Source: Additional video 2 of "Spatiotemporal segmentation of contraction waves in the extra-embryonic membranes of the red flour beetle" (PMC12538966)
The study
The authors image late embryos of the red flour beetle Tribolium castaneum by light-sheet fluorescence microscopy and develop software that marks tissue by how it moves. They study the extra-embryonic membranes; the outer one, the serosa, envelops the embryo and yolk.

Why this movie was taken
It applies the method to a side view of one untreated embryo. The transgenic line expresses mRuby2-tagged anti-histone nanobodies, which label nuclei (shown dark on white). Single panel: each frame is a maximum projection of the left lateral half, from a four-view fused, deconvolved recording. Anterior is up, ventral left and dorsal right, inferred from the analysis settings. Black arrows are displacement vectors between consecutive frames from particle image velocimetry. The legend gives the overlay colours: red where the software assigns a 'ventral phase' (posteroventral movement), blue a 'dorsal phase' (movement with a dorsal component). 100 frames, 3 min apart in the source recording; no clock or scale bar.

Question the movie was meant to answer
How do the extra-embryonic membranes move over time, and where and when does the software assign either phase?

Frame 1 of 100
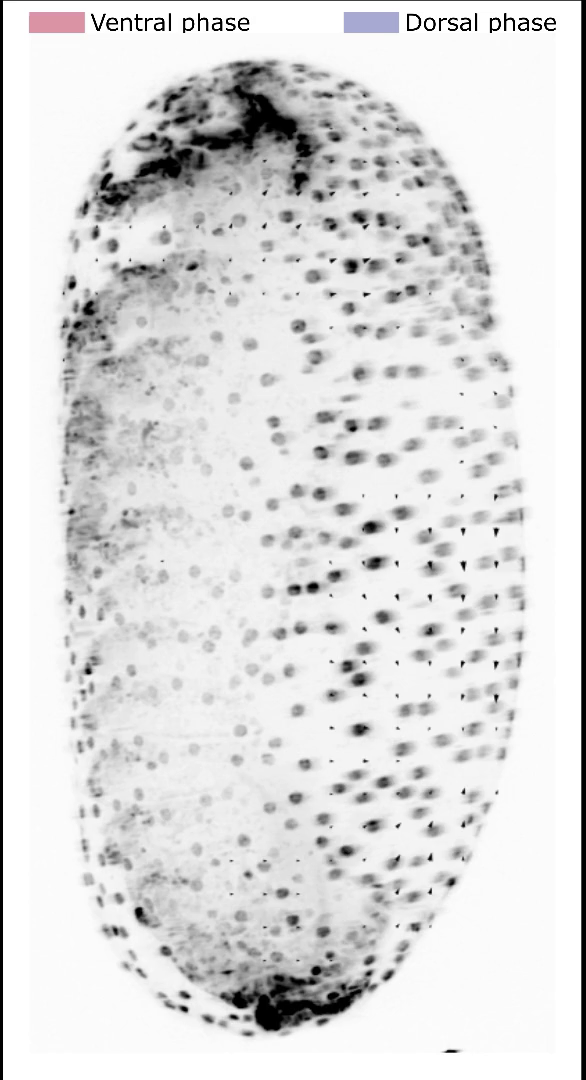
The embryo of this beetle develops beneath two thin epithelia. The outer serosa wraps embryo and yolk as a single flattened sheet; the inner amnion lies over the embryo's ventral side and joins its flanks. In Tribolium generally, the two membranes attach to each other, rupture ventrally near the head late in development, and are pulled back over the yolk. The serosa contracts and is internalised dorsally, allowing the flanks to close the back. The analysis asks how this tissue travels, and where its motion counts as posteroventral or dorsal.

Here the serosa still appears to be an intact cover. Its large, well-separated nuclei, as expected of a squamous and probably polyploid epithelium, spread over the dorsal yolk, continue faintly across the flank and line the ventral outline, set off from the embryo near the posterior pole. The embryo's small, crowded nuclei concentrate at the head, along the ventral side and at the posterior end, which suits an already retracted germband.

Displacement is small: mid-dorsal vectors point posteriorly, while some nearer the posterior pole point anteriorly. Neither phase is assigned. This could be slight yolk or membrane shifting before withdrawal; one interval cannot show whether it is sustained. The amnion cannot be separated by nuclei alone.

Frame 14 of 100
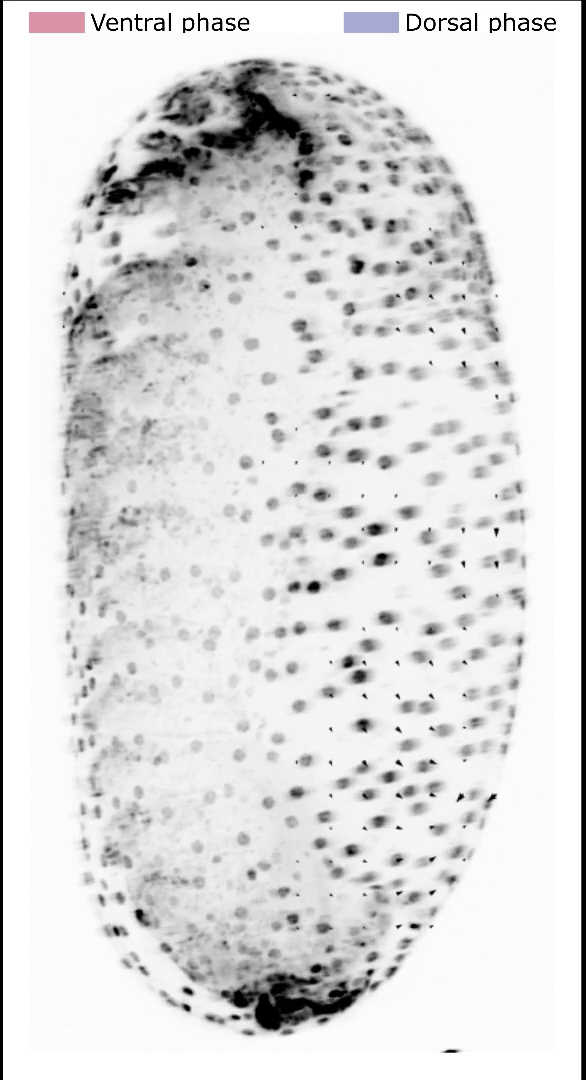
The serosa stays intact and shows no directed withdrawal over these roughly 33 minutes (the first three frames are one time point). Its nuclei still line the ventral outline and cover the flank and yolk, with nearly the same neighbours, so the sheet has neither torn nor begun an obvious large-scale contraction. The head and posterior end of the embryo also hold their positions.

The dorsal sheet is not quite still. Mid-dorsal vectors point posteriorly at first, anteriorly for a time, then posteriorly again, while anterodorsal motion briefly swings ventrally. The result is jostling, with at most a slight net dorsal or posterior shift of some anterodorsal nuclei. This answers the question left open earlier: the initial posterior motion was not steady. Contractions of the yolk or embryo beneath probably push the serosa about, although small registration shifts could contribute; nuclei alone cannot show the source of force. The software again assigns neither phase, consistent with a membrane that has yet to begin sustained movement.

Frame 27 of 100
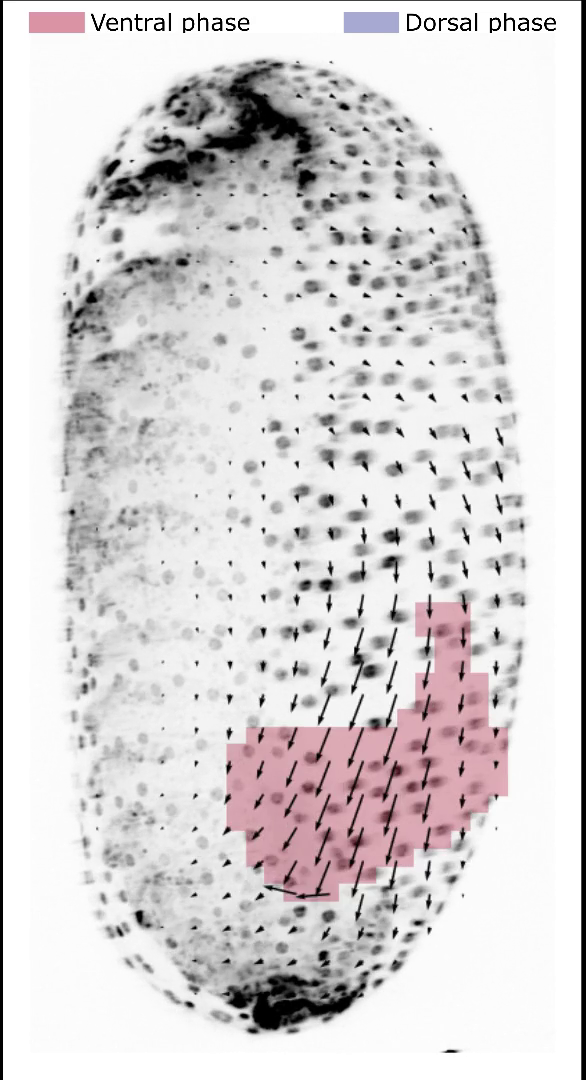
The serosa is still only jostling, but the overlay announces its first coordinated movement. Over these 36 or so minutes the vectors stay weak and change direction, and mid-dorsal nuclei gain at most a slight net dorsal shift. Then, in the last two frames, long arrows point posteroventrally across the posterior dorsolateral sheet and the software assigns a ventral phase there. Similar arrows just anterior are left out, so the marked patch understates the region involved.

The nuclei do not yet bear this out. Under the marked patch they move only about 1–2 µm per interval, no more than during the earlier jostling, so the vectors are either drawn ahead of the tissue or smoothed over time. The onset of real motion must therefore be read from the nuclei.

The arrows fade toward the ventral flank and the head, with small posterodorsal vectors anteriorly. If the motion follows, the sheet will strain locally; a whole-sample shift would move everything alike. The serosa still lines the ventral outline and shows no rupture, and the head and posterior pole hold their positions. A yolk or embryo contraction dragging the attached sheet, or active serosal contraction, could produce such a pattern.

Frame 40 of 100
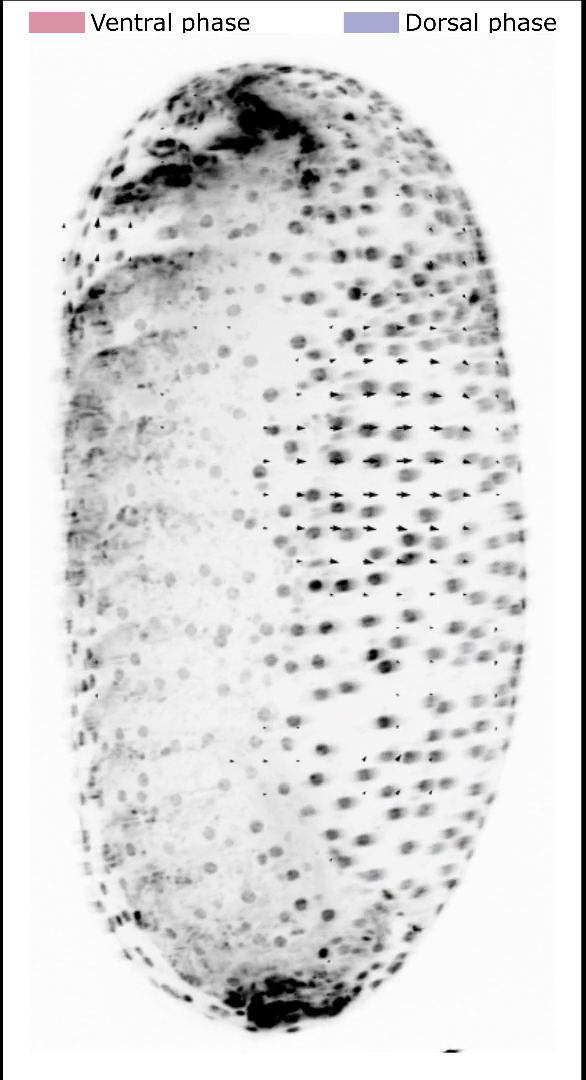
The serosa now makes its first real posteroventral pulse, brief and followed by a slower return. The nuclei step about 6 to 9 minutes after the arrows announced it: first those beside the posterior pole, by roughly 7 µm in one interval, then the posterior lateral sheet by about 4–5 µm, while the head hardly moves. They then creep back anterodorsally by 1–2 µm per interval, keeping their neighbours. The arrows peaked about two frames before the nuclei, so the overlay runs roughly 6 minutes ahead of the tissue.

The software switches nearly the same patch to dorsal phase, holds it for about 18 minutes as the motion weakens, then drops it. Only weak, mostly dorsal motion remains mid-dorsally.

The nuclei end about 6 µm dorsal of where they stood when the surge was marked, so the return carries the sheet past its starting place. Fast displacement and slow, fading return suggest that a brief pull, perhaps a yolk or embryo contraction, strained the serosa, which then recoiled. Elastic recoil alone would not overshoot, so active serosal contraction or a background dorsal creep probably contributes. Nuclei still line the ventral outline; "dorsal phase" here marks half of an oscillation, not withdrawal.

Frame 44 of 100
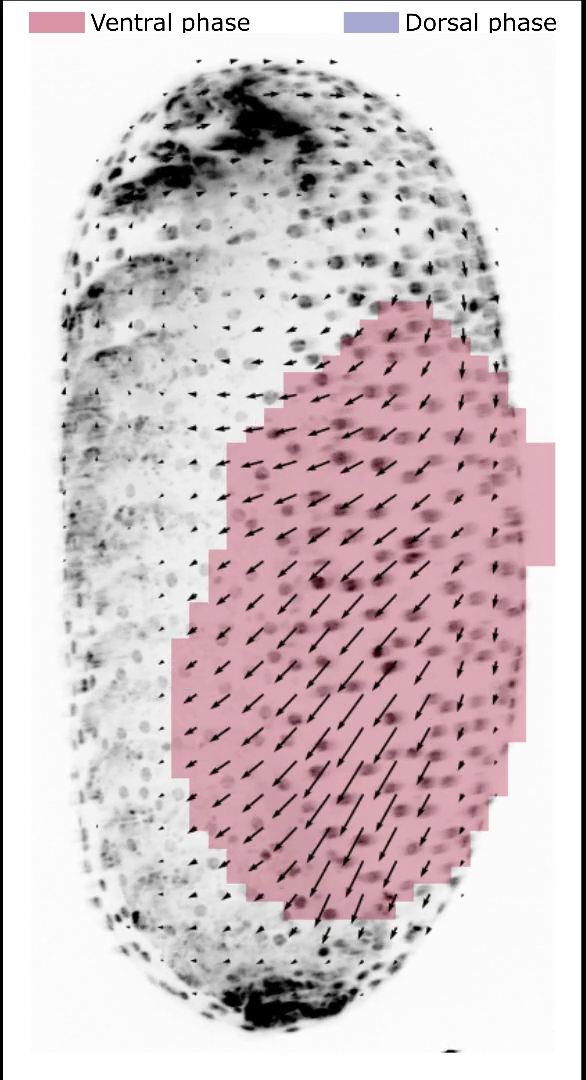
The serosa is probably entering a second, broader posteroventral pulse, but its nuclei have barely begun to follow. Weak dorsal motion turns posterodorsal, then posteroventral in the mid-dorsal sheet. Within about 6 minutes the ventral phase extends posteriorly over most of the dorsolateral serosa, with the strongest vectors now near its posterior part. Weak dorsal vectors at the head and anterior ones along the anteroventral margin suggest a loose circulation instead of whole-embryo drift.

Recognisable nuclei keep their neighbours, yet end slightly dorsal and often anterior of where they began, opposite to the arrows. As at the first pulse, the vectors therefore describe an upcoming displacement, so the overlay marks the pulse early.

Recurrence fits repeated pulling by yolk or embryo contraction, though serosal contractility remains possible. Nuclei still line the ventral outline, with no visible rupture or withdrawal.

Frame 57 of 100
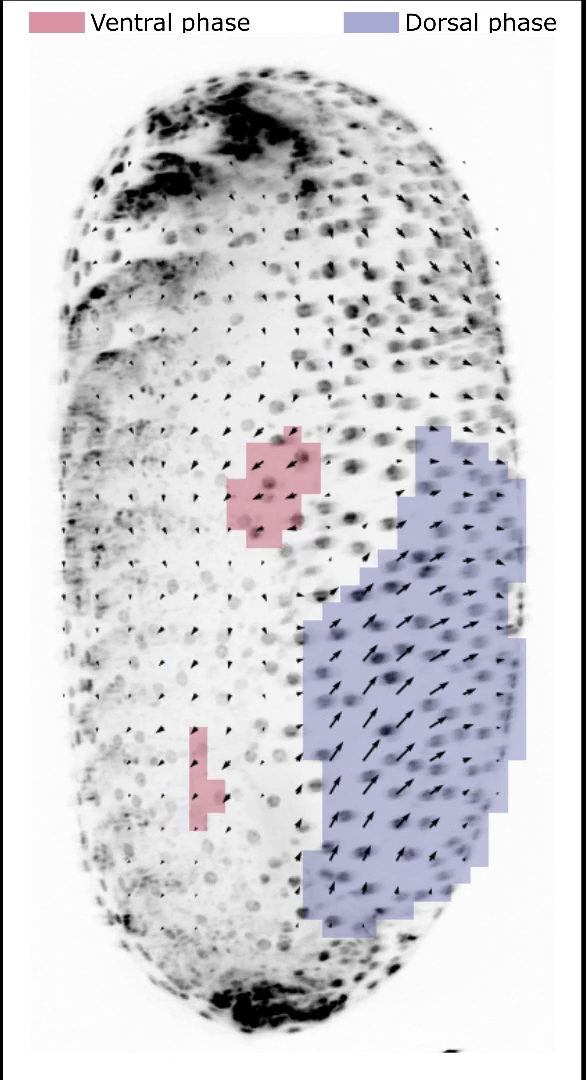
The serosa completes its second posteroventral pulse, recoils, then makes a third, so this is repeated straining of an intact sheet. In the second pulse dorsolateral nuclei step by up to about 9 µm in each of two intervals, between roughly 6 and 9 minutes after the last note, then return anterodorsally for about 12 minutes and drift a little further dorsally. Within the last 6 minutes they are thrown posteroventrally again, by up to about 10 µm per interval, keeping their neighbours. Each step comes about two frames after the arrows that announce it, so the present dorsal phase predicts the next recoil.

The sheet does not move all at once. In the second pulse, nuclei near the posterior pole move first and stop first, while the mid-flank is still carried ventrally 3 minutes later; the third also begins posteriorly. In the overlay, too, phases are split, with the posterior dorsal sheet now reversing while small lateral patches lag. That suggests strain travelling forward and sideways through a deformable, attached tissue; undulating posterior-to-anterior waves over the yolk are known from insects during early dorsal closure (PMC3828757). Nuclear pulses fall roughly 50 and then 33 minutes apart, fitting episodic pulling with recoil, though serosal contractility could contribute. Nuclei still line the ventral outline, so neither rupture nor withdrawal is evident.

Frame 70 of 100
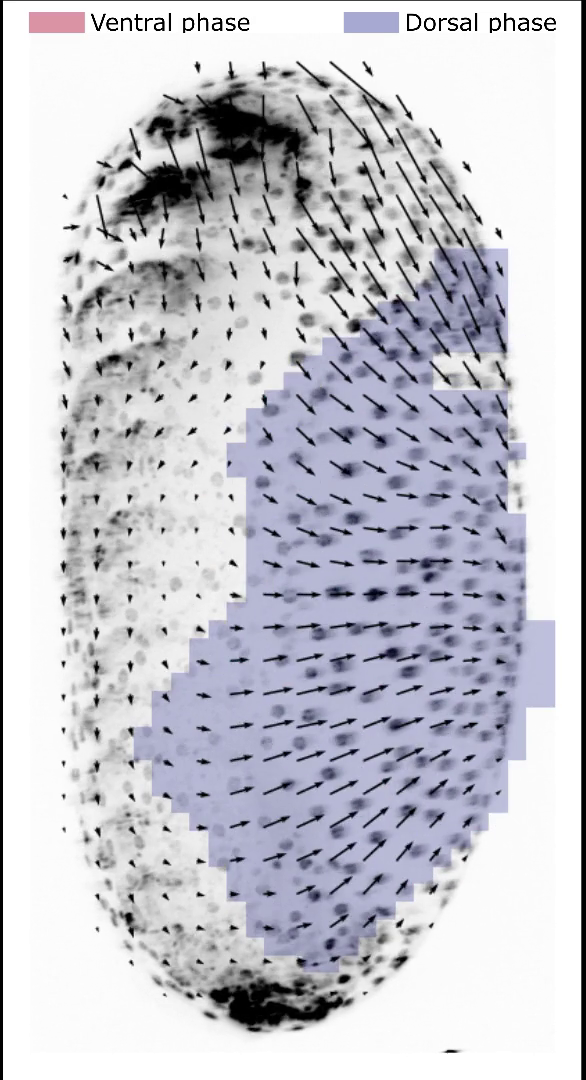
The serosa makes a fourth and stronger pulse, and the arrows now announce a pull from the front. The third pulse finishes first: the posterior sheet starts to recoil while mid-flank nuclei are still carried ventrally, then the whole dorsolateral sheet returns dorsally and its motion fades over about 18 minutes. A fourth posteroventral pulse then spans nearly the whole dorsal sheet, moving posterior lateral nuclei by roughly 15 µm in 3 minutes, while they keep their neighbours. Again the posterior part stops first and the mid-flank moves ventrally for another interval, so the lag is repeatable.

The vectors that follow differ from earlier recoils. They strengthen in the previously quiet head region, pointing posteriorly and posterodorsally, while posterior tissue points anterodorsally, so the predicted motion converges on the mid-dorsal side. Weak vectors at the posterior pole argue against whole-embryo drift. In Tribolium, anterior retraction is expected when the membranes open near the head and the serosa contracts dorsally, but contraction of an unopened serosa could also draw the front inward.

No gap is visible: nuclei still cover the anterior outline, and the head has not yet moved. Since arrows run ahead of displacement, later nuclear positions must confirm the pull.

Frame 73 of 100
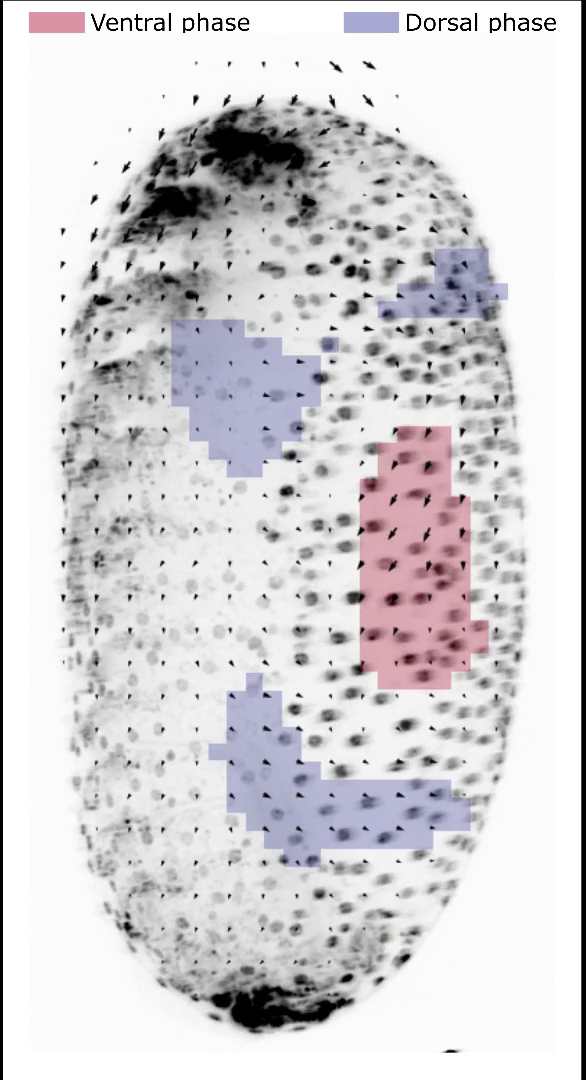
The embryo and its serosa shorten from the front: the head and the nuclei covering it are pulled posteriorly together by roughly 15–20 µm, while the posterior pole stays put. The anterior retraction anticipated by the arrows is therefore real. It is fastest over the first 3 to 6 minutes and then slows, and the anterodorsal serosal nuclei shift posteriorly and look more crowded, while pale flank nuclei move much less.

Because the head travels with its cover and nuclei still line the anterior outline, this is not yet serosa sliding off the head. Serosal tension could compress the embryo away from the eggshell: when rupture is blocked in Tribolium by Tc-zen2 RNAi, the serosa still contracts and the head is displaced from the anterior pole (PMC4786423). An opening out of view, or contraction of the embryo or yolk, could do the same.

The dorsal phase breaks into patches of weak motion and a ventral phase appears mid-dorsally. The pull has eased, and this reversal may announce another posteroventral pulse or a small rebound.

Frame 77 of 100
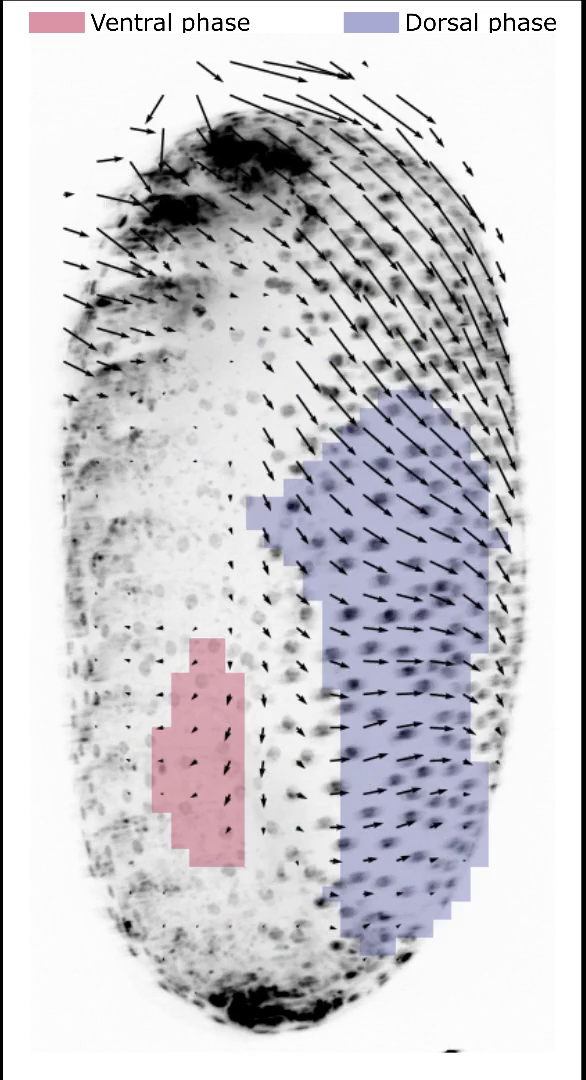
The serosa begins a fifth posteroventral pulse, and the anterior tissue is probably about to be pulled back hard. Ventral phase spans most of the dorsal and lateral sheet within 3 minutes. Mid-dorsal nuclei, however, only creep slightly posterodorsally until the last interval, when they jump posteriorly and somewhat ventrally while keeping their neighbours. The mid-dorsal ventral patch seen before therefore announced this pulse.

The arrows have already turned through posterior to posterodorsal. They are strongest over the anterodorsal serosa and also cross the anteroventral margin, while posterior dorsal vectors point dorsally, so the predicted motion converges on the back. The lingering ventrolateral patch repeats the delayed reversal seen before.

The head and its cover have shifted posteriorly only a little, and nuclei still line the anterior outline. Membrane opening with dorsal serosal contraction would explain this pattern, but a stronger embryo or yolk contraction could too; no rupture is visible.

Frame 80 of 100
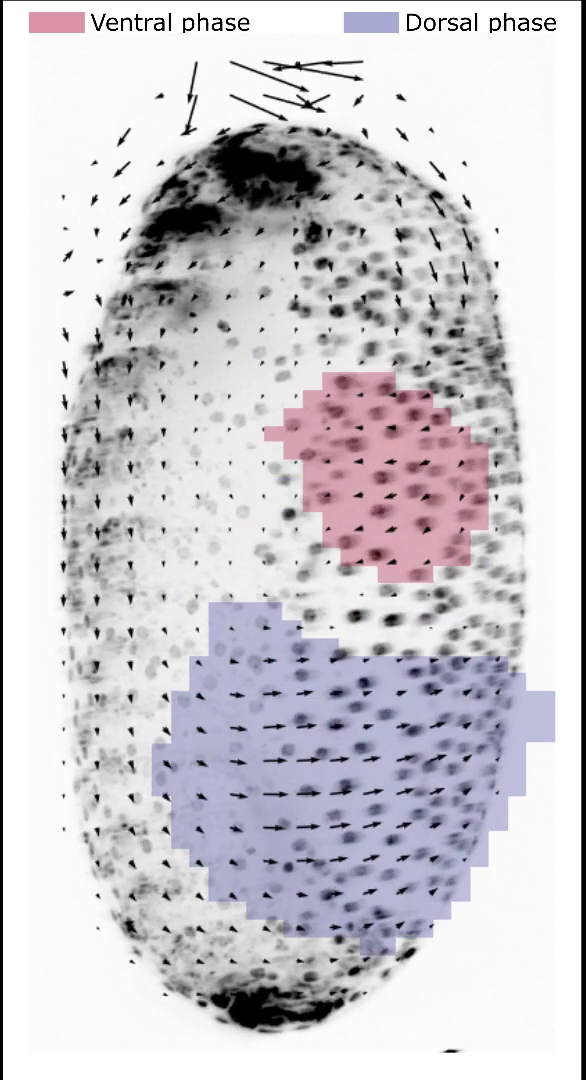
The serosa and the head beneath it are pulled hard posterodorsally, as the arrows predicted, but the pull lasts about 3 minutes and then fades. The head complex, the anterior outline and the anterodorsal nuclei shift together in that first step, the nuclei by about 13 µm; they creep slightly in the next and barely move in the last. The posterior pole stays put, so the embryo shortens further and its anteroventral contour draws inward. Serosal nuclei crowd behind the head while keeping their neighbours.

The two ends of the sheet now behave differently. Posterior dorsolateral nuclei recoil anterodorsally by about 8 µm in the last 6 minutes, as after earlier pulses, under a dorsal phase that briefly spans most of that sheet. The front does not recoil, so its shortening persists and must be held, by serosal tension or by the embryo's own contraction. The later split, with weak ventral phase mid-dorsally, resembles the patch that announced the last pulse, so another may follow.

Tissue above the head now looks paler between the outline and the crowded nuclei, perhaps because serosa is thinning or parting there. However, nuclei still line the outline, so rupture is unproven; serosal contraction and embryo contraction both remain possible.

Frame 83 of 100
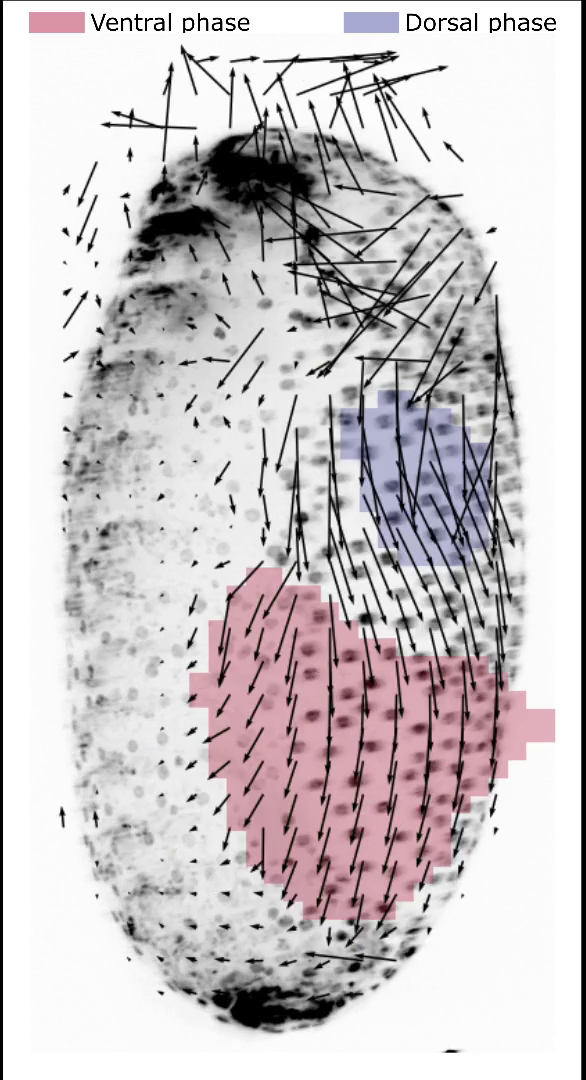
The serosa is probably on the verge of its fastest movement yet, although its nuclei have hardly begun to follow. The weak mid-dorsal ventral phase did announce another pulse, expanding over most of the dorsolateral sheet as its vectors turned from posteroventral to almost straight posterior. Recognisable nuclei meanwhile creep slightly dorsally, then step a little posteriorly in the last interval, keeping their neighbours.

Unlike before, the vectors rise steeply and lose order over the anterodorsal serosa behind the head. Image matching probably fails there because tissue is about to move too far or change too much between frames; those arrows cannot be read as real paths. Farther posteriorly they stay coherent, while the ventral flank is almost still. The dorsal patch marks mostly posterior flow with a dorsal component, so it is not a recoil.

Sudden anterior release followed by serosal contraction would fit membrane rupture. No torn edge is visible, however, and nuclei still line the anterior outline, so a strong embryo contraction remains possible.

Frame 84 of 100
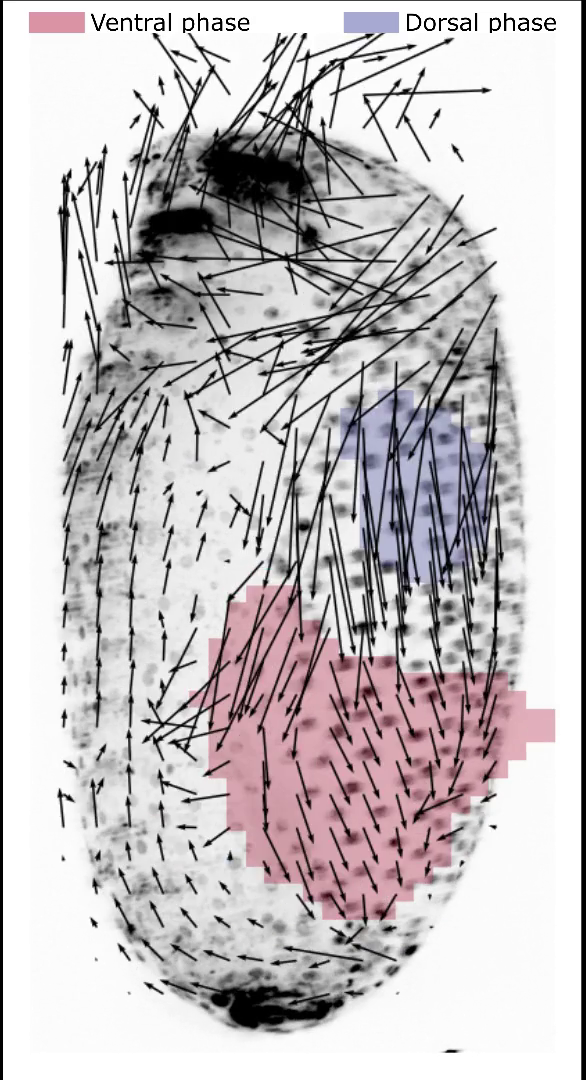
The membranes have probably just opened over the head, releasing the embryo's anteroventral side. Within one interval the smooth anteroventral contour becomes stepped: pale tissue with scattered nuclei flares out beyond the former outline, and a notch separates the head from the rounded lobe behind it. The dense head tissue hardly moves, so its covering has changed shape more than its position. A taut serosa would hold such lobes under one smooth surface, so loss of its tension fits rupture; in Tribolium the amnion opens first, in an anterior-ventral cap, and the serosa a few minutes later (PMC4786423). A forceful embryo contraction could also push tissue out, and no torn edge is resolved.

The dorsal sheet begins to slide back at the same moment. Anterodorsal serosal nuclei shift about 7 µm posteriorly and look less crowded, while posterior ones step about 5 µm posteroventrally, in line with the ventral-phase patch still drawn over them. Vectors now oppose each other, anterior along the ventral flank and posterior over the back, suggesting that embryo and serosa are about to slide apart. Arrows around the head remain unreliable.

